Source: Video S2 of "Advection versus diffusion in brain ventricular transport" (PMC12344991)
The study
The authors combine computer models of cerebrospinal fluid (CSF) flow and solute transport with live imaging of zebrafish embryos, to ask what motile cilia, heartbeat-related pulsations and diffusion each contribute to moving molecules in the brain ventricles.

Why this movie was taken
It shows the photoconversion experiment used to check the model. A living, anaesthetised 2-day-old transgenic embryo secretes Dendra2, a 26 kDa photoconvertible protein, into its ventricles. Green is unconverted Dendra2; magenta is converted Dendra2. A 405 nm laser is aimed repeatedly, between scans, at a 16 µm circle in the dorsal-posterior part of the middle (diencephalic) ventricle, from frame 11 (about 27 s) to the end; earlier frames are baseline. Single panel, lateral view, one confocal plane covering the anterior (telencephalic), middle and posterior (rhombencephalic) ventricles; anterior is presumably left. 300 frames, 2.67 s apart, clock 0 to 798 s. Scale bar 100 µm. The genotype is not stated for this movie; it is probably a control with motile cilia.

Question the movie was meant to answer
Where does converted protein appear over time, and how does its distribution among the ventricles change?

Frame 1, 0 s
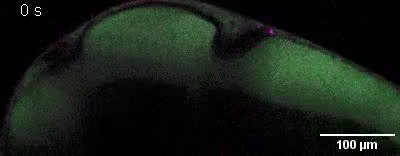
The embryo's brain ventricles form a chain of CSF-filled cavities, and secreted Dendra2 acts here as a dissolved protein tracer within them. Unconverted Dendra2 fills the anterior (telencephalic), middle (diencephalic) and posterior (rhombencephalic) ventricles, while the surrounding neural tissue stays dark, including the fold between the middle and posterior cavities, so the protein is held mostly in the fluid. The dimmer anterior ventricle and the faint ventral margins probably reflect how this single optical plane cuts the cavities, rather than less protein there.

In zebrafish embryos of this age, motile cilia beat in the brain and are especially active in the diencephalon (PMC4915066), where they can drive local circulation. Heartbeat-related pulsations push CSF back and forth through the narrow connecting passages, and a 26 kDa protein also diffuses, covering about 100 µm in tens of seconds but several hundred only over many minutes. Converting Dendra2 at one dorsal-posterior site in the middle ventricle will tag molecules at a known source, showing how quickly they mix within that cavity and cross into its neighbours.

For now the system is at baseline, and no ventricle holds clear converted signal. Unconverted Dendra2 is fairly even through the middle ventricle except in its posterior third, which is already about 20% brighter, probably for optical reasons, so extra brightness there need not mean extra protein. The small bright spot in the converted channel at the dorsal surface above the fold precedes the laser, so it is probably autofluorescence or pigment.

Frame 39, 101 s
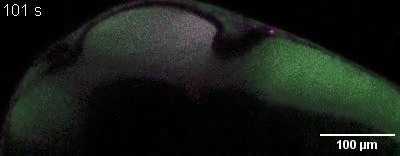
The laser is now tagging Dendra2 faster than transport can even it out, so the middle ventricle holds a gradient of converted protein fed by a continuing source. At 16 s this cavity was still unconverted. By 34 s, seconds after the laser began, converted Dendra2 occupies its dorsal-posterior corner well beyond the 16 µm target, while the unconverted form dips there by about 6%. The first converted protein reaches the anterior end by roughly 80 s, but at 101 s that end still holds only about a quarter to a third of the source level.

The plume advances forward faster under the dorsal roof than deeper in the cavity: between about 45 and 100 s, mid-cavity fluid near the roof carries roughly one and a half times the converted signal of ventral fluid at a similar distance from the laser. Diffusion alone could probably carry a 26 kDa protein this far, but it should spread more symmetrically. The lean therefore suggests that ciliary circulation is helping, as in the study's own flow simulation (Video S1), where CSF runs forward along the roof and back along the floor.

The posterior and anterior ventricles still hold overwhelmingly unconverted Dendra2, so exchange between cavities lags behind mixing within one. Converted signal is rising along the middle ventricle's floor, although part of the mixed tint at this margin was there before the laser.

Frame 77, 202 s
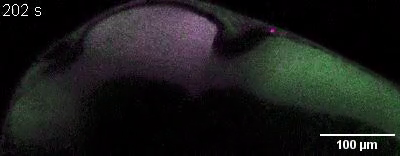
The middle ventricle is changing from a local plume into a well-stocked reservoir of converted Dendra2, because exchange with its neighbours does not clear the protein as fast as the laser makes it. Converted protein has built up at the anterior end since its first arrival, and by 202 s it colours nearly all of the cavity. The front still holds only about half the level found at the dorsal-posterior source, as expected while conversion continues. The cavity is roughly 180 µm long, so diffusion could account for the timing. The early lead under the roof has faded, leaving mainly a front-to-back gradient.

The converted signal along the ventral margin has strengthened, which supports spread towards the passages. Both neighbours now begin to receive it. Converted protein first rises above noise at the entrance of the posterior ventricle at about 110 s and in the anterior ventricle at about 130 to 150 s, and by 202 s it is a slight admixture in each. In the posterior ventricle the admixture weakens with distance from the passage and is barely detectable at the far end. Unconverted signal has also dimmed by 5 to 10% in both, even where almost no converted protein has arrived, so bleaching probably contributes and dimming alone does not demonstrate exchange.

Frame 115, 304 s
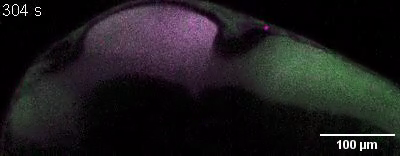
The middle ventricle keeps gaining converted Dendra2, so conversion still outpaces exchange with the neighbouring cavities, although the rise is slower than in the first minutes. Its unconverted signal hardly falls, staying near 93% of the starting level, so the target has not run short of molecules to convert. Converted protein remains most concentrated in the posterior half, near the laser target, and the enriched zone extends farther forward and ventrally by 304 s. The persistent gradient means that diffusion and any ciliary stirring still have not evened out the cavity against a continuing source.

Exchange between ventricles is now easier to see. Converted protein tints the ventral routes towards both neighbours, and the anterior ventricle shifts further towards a mixture. The posterior ventricle stays mostly unconverted in appearance, but the admixture now forms a gradient, about three times stronger near the passage than in the far part in view, as expected if protein is entering from the middle cavity. Its larger fluid volume probably dilutes what arrives, so its weaker colour need not mean a smaller inflow. These frames do not separate diffusion from pulsatile exchange.

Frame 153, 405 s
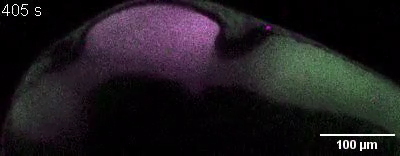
The middle ventricle now shows strong converted Dendra2 throughout, and its front-to-back gradient has become proportionally shallower. By 405 s its anterior half holds about two thirds of the level at the dorsal-posterior source. The whole cavity is still gaining converted protein almost as fast as in the previous interval, while its unconverted signal stays close to the starting level. The laser therefore still finds unconverted molecules to tag, and the fall in relative contrast probably reflects diffusion and any ciliary stirring spreading an accumulating pool. The two channels are scaled separately, so a strong converted appearance does not mean that most molecules are converted.

Exchange with the neighbours continues slowly. The anterior ventricle drifts towards a dim mixture that looks nearly balanced. The posterior ventricle loses its pure unconverted appearance first at its anterior end, next to the passage, while its far end stays mostly unconverted. This graded pattern supports entry of converted protein from the middle cavity better than bleaching alone, which should not favour the passage end. The contrast between the middle and posterior cavities persists, so the narrow connection probably limits transport, whether by diffusion or pulsatile exchange.

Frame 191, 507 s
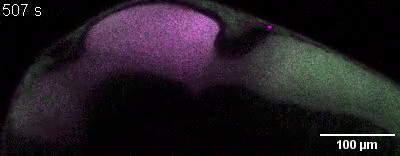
The middle ventricle now acts as a converted Dendra2 source for both neighbours, while the laser keeps topping it up. Converted protein has risen by about 15% at the dorsal-posterior target since 405 s and in similar or greater proportion farther forward, and the peak stays at the target up to 507 s. Unconverted molecules evidently still reach the laser, probably including some entering from the neighbouring ventricles as converted ones leave.

Converted protein is stronger along both ventral routes, and the two neighbours fill in different ways. In the anterior ventricle, relative to the signal it began with, converted protein is even from front to back, with a higher level only where the cavity meets the passage. A cavity about 80 µm across can be evened by diffusion in under a minute or so, so it mixes faster than it fills. In the longer posterior ventricle the mixed zone extends farther from the passage and still grades about twofold down to the far end. Both patterns fit entry through a limiting passage. The slow, graded spread is compatible with diffusion, but pulsatile or ciliary mixing could contribute.

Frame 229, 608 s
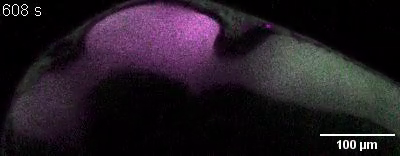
All three ventricles keep accumulating tagged protein, with conversion in the middle cavity still ahead of export. Converted Dendra2 rises by about 10% at the dorsal-posterior target between 507 and 608 s, a gain only slightly smaller than in the previous interval, and the peak stays there. The anterior half of the cavity holds nearly three quarters of the source level once its dimmer starting signal is allowed for. A lasting peak implies that unconverted protein still reaches the laser, and that neither diffusion nor any ciliary stirring erases the local excess.

The proportional change is larger downstream, by roughly a third in each neighbour. The anterior ventricle now leans towards converted protein in appearance and remains even from front to back. In the posterior ventricle the near-balanced appearance extends well beyond the passage, and the far end is losing its unconverted dominance, so tagged molecules have probably travelled a few hundred micrometres. Diffusion over about ten minutes could account for that reach, but pulsatile exchange or ciliary mixing may assist. The steep step in composition between middle and posterior cavities persists, again pointing to the passage as the bottleneck.

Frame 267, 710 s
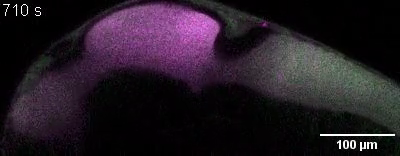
The middle ventricle still gains converted Dendra2, by about 8% at the dorsal-posterior target between 608 and 710 s, so laser conversion has not yet been matched by export. The rise has slowed only gently, and the peak near the target persists. Fresh unconverted protein therefore probably still reaches the laser, some of it by return exchange from the neighbours.

Both neighbours continue to fill. The anterior ventricle gains roughly a fifth more converted protein in this interval and stays even from front to back. The posterior ventricle looks close to an even mixture over more of its length, with a slight unconverted bias only towards its far end. Its dorsal and ventral fluid have nearly the same composition, so spread across the depth of this cavity keeps up with the slow supply along it. The sharp compositional step across the posterior passage remains, so that connection still limits exchange. The tissue shifts slightly, so small brightness changes along the ventral margin may reflect the optical plane rather than transport. These frames leave diffusion, pulsations and cilia unseparated.

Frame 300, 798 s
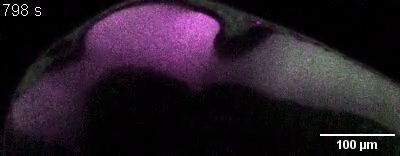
The ventricles finish still accumulating converted protein: the laser keeps tagging Dendra2 in the middle cavity while converted molecules leak to both neighbours. Between 710 and 798 s the converted signal rises by about 8% at the dorsal-posterior target, with a similar gain across the rest of the cavity, so no plateau is reached. The peak at the target remains, so unconverted protein must still be reaching it.

The anterior ventricle gains about a fifth more converted protein and leans further towards it. The posterior ventricle also rises, looking close to an even mixture with a slight unconverted bias towards its far end, and composition still changes steeply near its entrance.

Over about 13 minutes, converted protein has therefore filled the middle cavity within minutes, then entered both neighbours more slowly without equalising them. This fits limited exchange through narrow passages. In other embryos at 51–54 hours, tracer moved preferentially from the middle ventricle into both neighbours (PMC4915066), but this movie has no converse conversion to test direction. Separating diffusion, pulsations and cilia would need the model or embryos lacking ciliary motility or heartbeat.

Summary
Zebrafish brain ventricles are CSF-filled cavities joined by narrow passages, and secreted Dendra2 serves here as a tracer of transport through them. At 0 s all three hold unconverted protein. Laser conversion starts at about 27 s, and by 34 s converted Dendra2 spreads beyond the 16 µm target. It advances forward fastest under the dorsal roof, first reaches the anterior end of the middle ventricle by about 80 s, and colours nearly all of that cavity by 202 s.

Exchange with the neighbours is slower. Converted protein becomes detectable at the posterior entrance at about 110 s and in the anterior ventricle at about 130 to 150 s. The small anterior ventricle then fills evenly and leans towards converted by 608 s. The longer posterior ventricle keeps a gradient falling away from the passage, already clear at 304 s, and looks close to balanced over much of its length by 710 s. All three cavities are still gaining converted protein at 798 s, with no plateau, and both the step at the posterior entrance and the peak near the target persist. Continued tagging and limited exchange between cavities explain this. Diffusion could account for most of these timings, but the early dorsal lead suggests some help from ciliary flow, and heartbeat pulsations are not excluded.

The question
Converted Dendra2 appears first near the dorsal-posterior target, then fills the middle ventricle, and enters both neighbours through the ventral routes within roughly the same minute. The distribution stays unequal at the end: the middle cavity is richest, the anterior leans towards converted, and the posterior looks roughly like an even mixture with an unconverted bias towards its far end. The movie answers the order and direction of spread clearly, in the frames at 34, 101, 202, 405, 608 and 798 s. It answers the amounts only partly. The channels are scaled separately, and the unconverted signal falls by less than a fifth in the main cavities, so a balanced appearance does not mean equal numbers of molecules. One optical plane, bleaching and unequal cavity volumes add further limits. It does not cleanly separate the transport mechanisms.

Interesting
First, between about 45 and 100 s the plume in the middle ventricle leans forward under the roof, with about one and a half times the converted signal of ventral fluid at a similar distance from the laser. The lean fades by about 200 s, so it is not a fixed optical effect. It matches the direction of the ciliary vortex in the study's own simulation (Video S1), although the real depth of the converted column could also shape the plume. Confidence is moderate. The same experiment in embryos with immotile cilia should abolish it.

Second, the tissue above the fold keeps a weak, nearly constant signal in both channels from 0 to 798 s, although the adjacent fluid gains much converted protein. It may be autofluorescent, or hold intracellular Dendra2 that does not exchange with CSF. Confidence in the persistence is high. Non-transgenic siblings, and converting this tissue directly, would distinguish the two.

Third, the bright dorsal spot shifts anteriorly and dorsally by roughly 20 µm over the movie, more than half of it after about 640 s, while the nearby ventricle wall moves only about 4 µm. It could be a migrating pigment cell or macrophage, or surface tissue sliding. Confidence in the shift is moderate, and in its cause low. Z-stacks with pigment-cell and macrophage reporters would identify it.

